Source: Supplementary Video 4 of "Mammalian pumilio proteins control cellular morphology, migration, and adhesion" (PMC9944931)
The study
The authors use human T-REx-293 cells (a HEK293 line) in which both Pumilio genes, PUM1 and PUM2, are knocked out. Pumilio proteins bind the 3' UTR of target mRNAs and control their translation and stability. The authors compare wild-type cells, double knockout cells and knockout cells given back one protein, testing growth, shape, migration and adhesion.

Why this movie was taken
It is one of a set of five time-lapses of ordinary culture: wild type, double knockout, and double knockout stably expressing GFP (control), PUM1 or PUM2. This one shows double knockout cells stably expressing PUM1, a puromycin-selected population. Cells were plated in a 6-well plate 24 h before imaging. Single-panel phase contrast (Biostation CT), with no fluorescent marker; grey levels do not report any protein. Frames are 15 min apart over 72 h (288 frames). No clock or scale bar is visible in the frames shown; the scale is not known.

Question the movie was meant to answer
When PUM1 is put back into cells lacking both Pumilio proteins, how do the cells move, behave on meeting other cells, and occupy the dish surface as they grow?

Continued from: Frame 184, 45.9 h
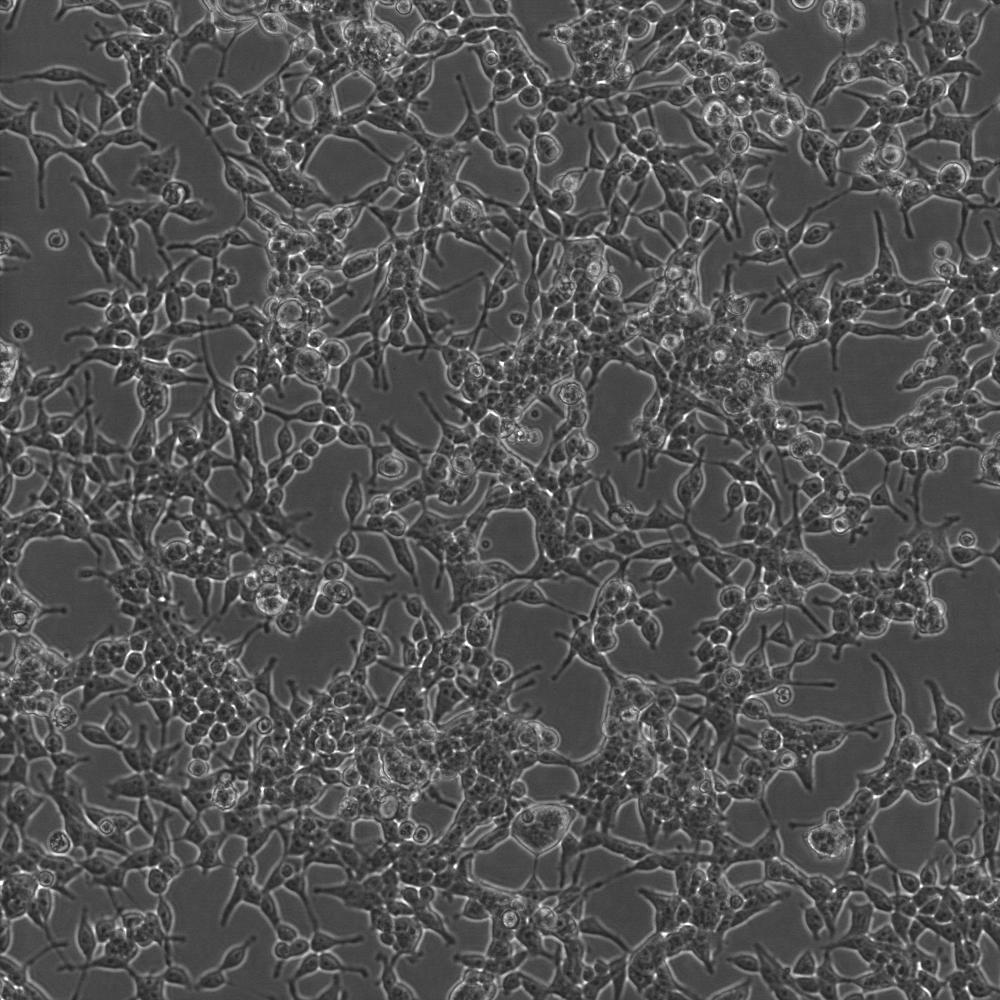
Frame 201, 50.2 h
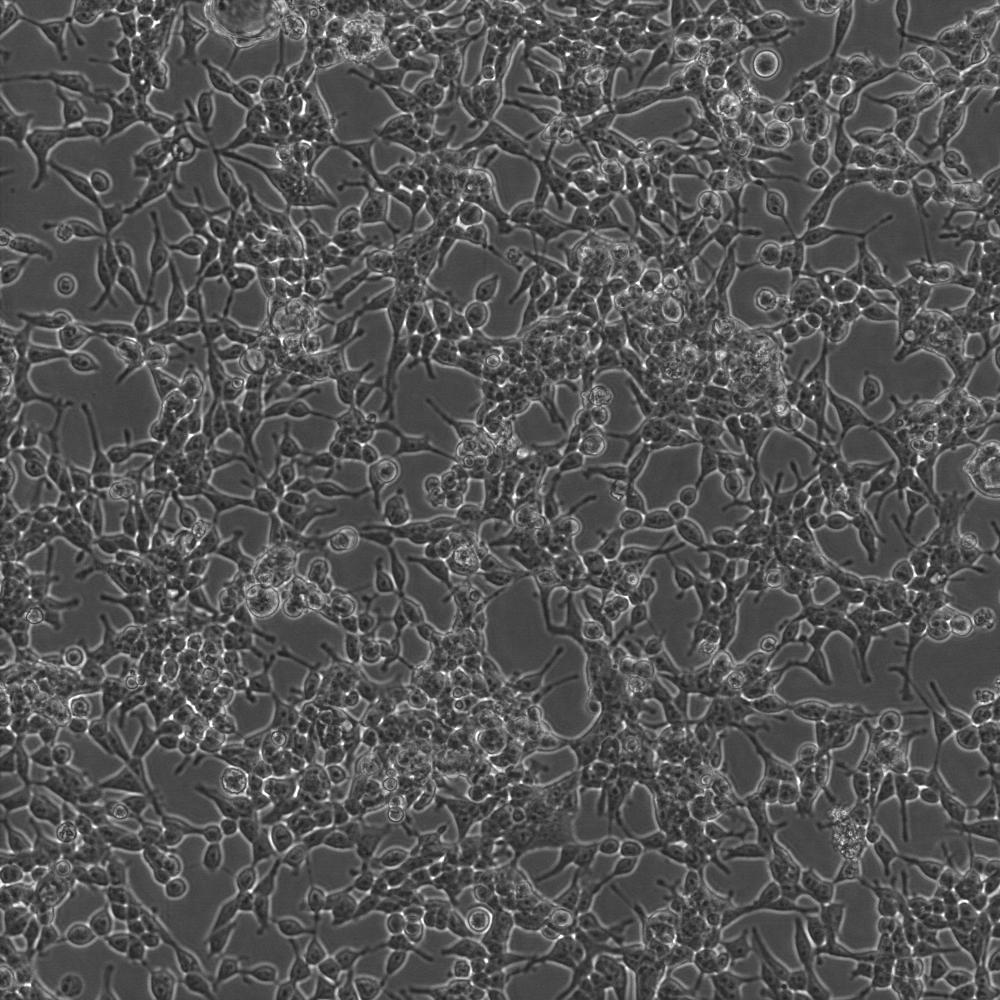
The PUM1-expressing cells are now filling gaps from their rims, dividing large openings into smaller, enclosed ones. Below the junction of the two central patches, cells stretch across the wide gap by about 48.2 h, and by 50.2 h several short bridges cross it. The earlier retraction there is thus being recovered. The notch above the junction also fills by about 48.7 h, so two lobes become one thick mass. Actin protrusion probably starts each bridge, with cadherin contacts and integrin grip then securing it. In the lower centre, a tall cell body in its own opening gives way to flat, spread cells.

A round cell appears in the gap at 48.2 h and is gone by 49.4 h; it may be weakly attached. In the enclosed gap at right, another stays round before becoming a short spindle by 50.2 h, suggesting that it gained grip.

The ragged cell at lower right is now a cluster of granules, favouring death over mitosis. New gaps open at left, so tension still offsets some of the gain.

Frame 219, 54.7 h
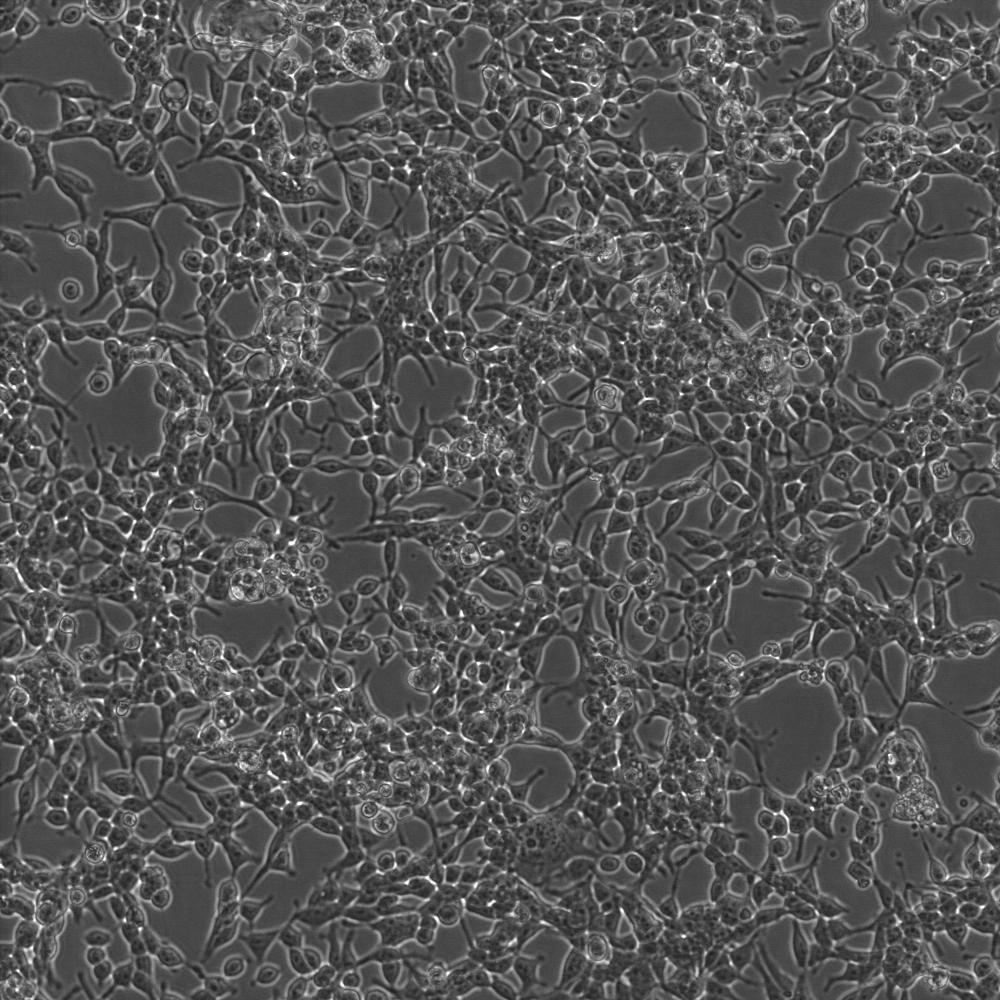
PUM1-expressing cells now fill many of the small openings, while the largest ones stop shrinking. In the wide lower-central gap, cells advance from the upper rim by 50.9 h and cross it by about 52.4 h. Across the field the biggest openings shrink until about 52 h, then widen again as small ones disappear. Several survivors are smooth-edged, suggesting that a rim held by cell-cell junctions under actomyosin tension resists inward spreading. By 54.7 h cells and their halos occupy nearly nine-tenths of the field.

Tension probably costs cover elsewhere. To the left, the piled clump gathers in its arm of round cells by about 52.4 h. The neighbouring bare area widens until one spindle-shaped cell spans it, a link that holds from 53.2 to 54.7 h. Another opening enlarges below it, and at lower right a chain gives way to a broad, rounded gap.

More cells occupy the openings right of centre, where the piled central masses also lie flatter, so spreading probably contributes to cover alongside growth. In the left gap, a solitary cell stays round throughout, longer than mitotic rounding usually lasts, so weak attachment is more likely.

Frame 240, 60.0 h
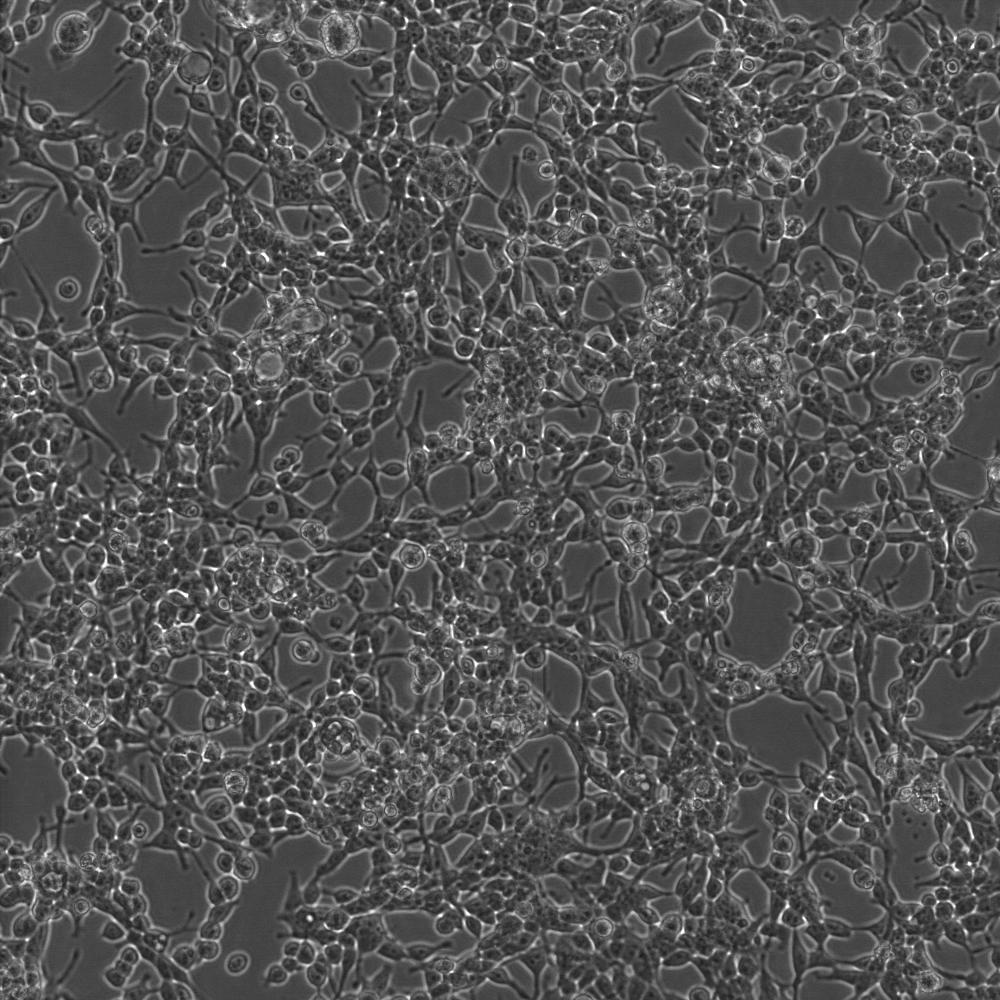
PUM1-expressing cells have now stopped gaining ground overall: some openings close from all sides while others open, so net cover levels off near nine-tenths of the field. About half of the bare surface present at one time is occupied some 2.5 h later, and an equal area is exposed elsewhere. Any added cells must therefore pack or pile into ground already held. Under the piled clump at left, the gap narrows from 54.7 to 56.4 h and cells have filled it by about 57.2 h. The clump's scattered round cells gather into one broad mound embedded in its neighbours, so adhesion and crowding probably hold it in place as cells crawl into the gap.

Further down the left edge, cells and their long processes withdraw after about 57.2 h, leaving a wide bare area from 58.2 to 60 h. At upper right, strands also pull back and widen an opening, which a triangular cell still spans. At lower right, one rim smooths into an oval while cells encroach on the gap beneath it. A thin chain between them holds, consistent with tension carried through cadherin junctions.

A solitary round cell at upper left remains unspread, again favouring weak attachment over mitosis.

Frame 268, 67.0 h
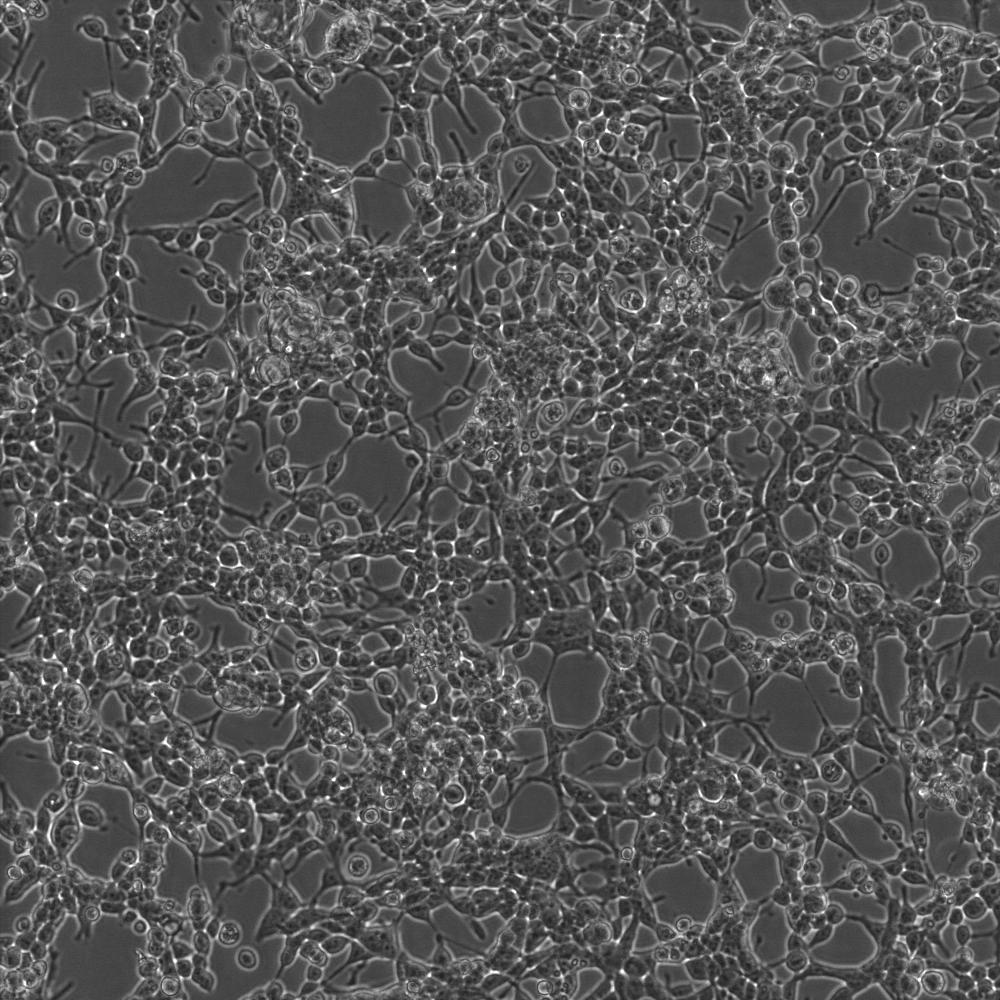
PUM1-expressing cells are still exchanging cover for tension: openings appear around contracting groups and are later reclaimed, while the field remains perforated. In the dense lower left, a cluster tightens from 61.2 h and bare surface opens around it, greatest around 64.7 h. Neighbours then spread in, and by 67 h the upper opening is largely filled and the lower one narrower. Actomyosin tension probably tore weak links, then crawling restored cover. A round cell in that gap stays unspread for seven hours even as neighbours close around it, favouring poor attachment over mitosis.

Below, pointed cells advance from the upper rim of the large bare area, mainly after 65.7 h. Elsewhere the trade reverses: in the lower centre, a smooth-edged oval enlarges by 61.2 h and persists, and a rounded gap widens at upper left. At upper right, a chain links the groups across the opening by 64.7 h, then becomes a column of rounded cells, again suggesting that a link precedes occupation.

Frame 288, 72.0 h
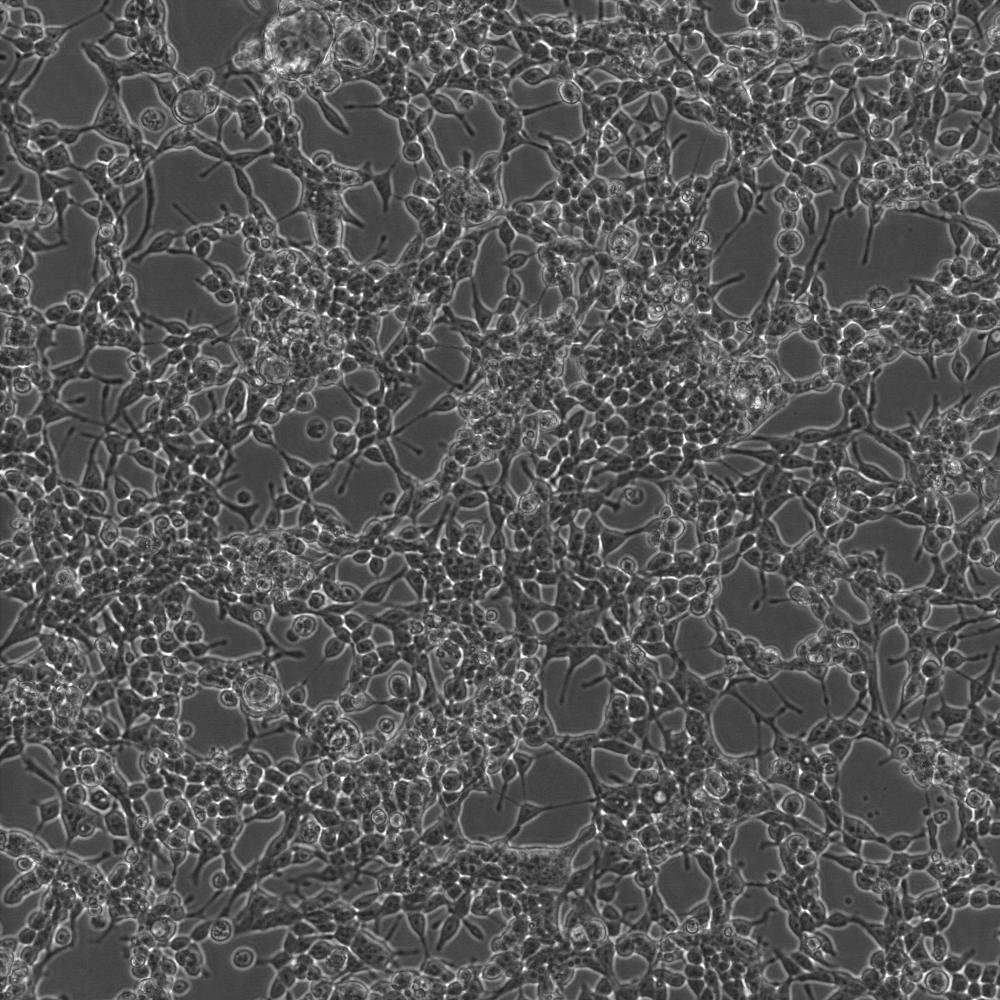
The PUM1-expressing cells end the recording still trading cover between places without net gain, as a dense but perforated network. In the lower left, the cluster between two gaps shows both directions. Cells narrow the lower gap by about 69.5 h, but it reopens by 70.2 h as the cluster gathers into a compact sphere by 71.2 h. Adhesion and actomyosin tension probably beat substrate grip there. A piled mass at the top edge rounds up in the same way by about 69.5 h. The granular round cell in the upper gap stays unspread, again pointing to poor attachment.

Nearby, cells reclaim another gap further down the left side, whereas the lower-central oval widens by 68.7 h until a multipolar cell spans it. New openings appear at lower right by 70.2 h and beside the right-hand patch, where linked cells form a straight, taut margin. The column of rounded cells at upper right thins, so a link need not lead to lasting occupation. Overall cover stays near nine-tenths of the field, with about as much surface exposed as occupied. Whether PUM1 causes this pattern requires the companion movies.

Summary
HEK293-derived cells with PUM1 as their only Pumilio grow as an adhesive, apparently contractile network. Single cells extend processes, join neighbours and seem to pull on them, probably through actin protrusion, cadherin junctions and actomyosin. In other work, 293 cells depend on N-cadherin for this adhesion: without it they grow singly, spread little and do not aggregate (PMC5936767). Integrin grip probably decides whether a group flattens or heaps up.

At 0 h the cells are sparse, many of them round, and with their halos fill about 30% of the field. Over the first 12 h strings form, fold, fuse and break with little gain in cover (to about 36%). Cover then rises by about 1.5% of the field per hour, to half by 22 h and 80% by 46 h, as branched groups (15.8 h) become a mesh (29.6 h). Division is best supported at 33–37 h, when round cells become pairs. The piled central mass flattens by 39.6 h and merges with its neighbour by 42.6 h. From about 54 h cover stays level near 90% to the end, although gaps keep closing and opening. At 72 h the layer is dense but perforated, with spread sheets, piled masses and a few compact spheres.

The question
The cells move mainly by local elongation, retraction and being carried with their groups. In the first 8 h, the few cells that stayed isolated long enough to follow (13) moved a median of only about a quarter of a cell diameter net in 3 h; this sample favours slow cells. On meeting, cells usually attach, but many contacts later break or reform (3–5, 25.6–26.6 and 30.6–32.6 h). They occupy the dish by joining groups, flattening and dividing, first as strings, then as a mesh, then as a dense layer with gaps whose total area no longer falls.

The movie answers the descriptive question clearly for contact and occupation, but only partly for movement, because grouped cells could not be followed and the scale is unknown. Alone it cannot show that PUM1 causes these behaviours. In the companion movies, knockout and GFP-control cells remain in compact islands joined by threads and fill only about half of the field by frame 288. PUM2 cells reach about 84%, and wild-type cells close almost completely. PUM1 therefore appears to restore spreading and occupation substantially but not fully. This rests on one field per line, with unequal starting densities and uncertain timing for the wild-type and knockout files.

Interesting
1. Thin processes can precede occupation. At upper right a process made contact by about 31 h and cell bodies replaced most of it by 36.1 h, although a later column there thinned by 72 h. Processes may serve as tracks or tethers. Moderate confidence in the sequence, low in guidance; test by cutting processes with a laser and imaging labelled actin.

2. Cover levels off from about 54 h while gaps keep turning over: about half of the bare surface is occupied within 2.5 h and an equal area is exposed elsewhere. Small gaps often close, but large, smooth-edged ones persist. Junctional tension may balance inward crawling. High confidence in the plateau, low in the cause; test with myosin-II inhibition, laser cuts at gap rims and stronger matrix coating, and compare with wild-type cells, which close their gaps.

3. Groups switch between heaped and flattened states: the central mass flattens at 36.6–39.6 h, whereas a lower-left cluster becomes a sphere by 71.2 h. Contact may also aid grip, since one long-rounded cell flattened within an hour of its cluster touching neighbours (36.6–38.4 h). This could reflect a shifting balance of cell-cell and substrate adhesion. High confidence in the shapes, low in the cause; test with live cadherin and focal-adhesion reporters and traction force microscopy, comparing all five lines.

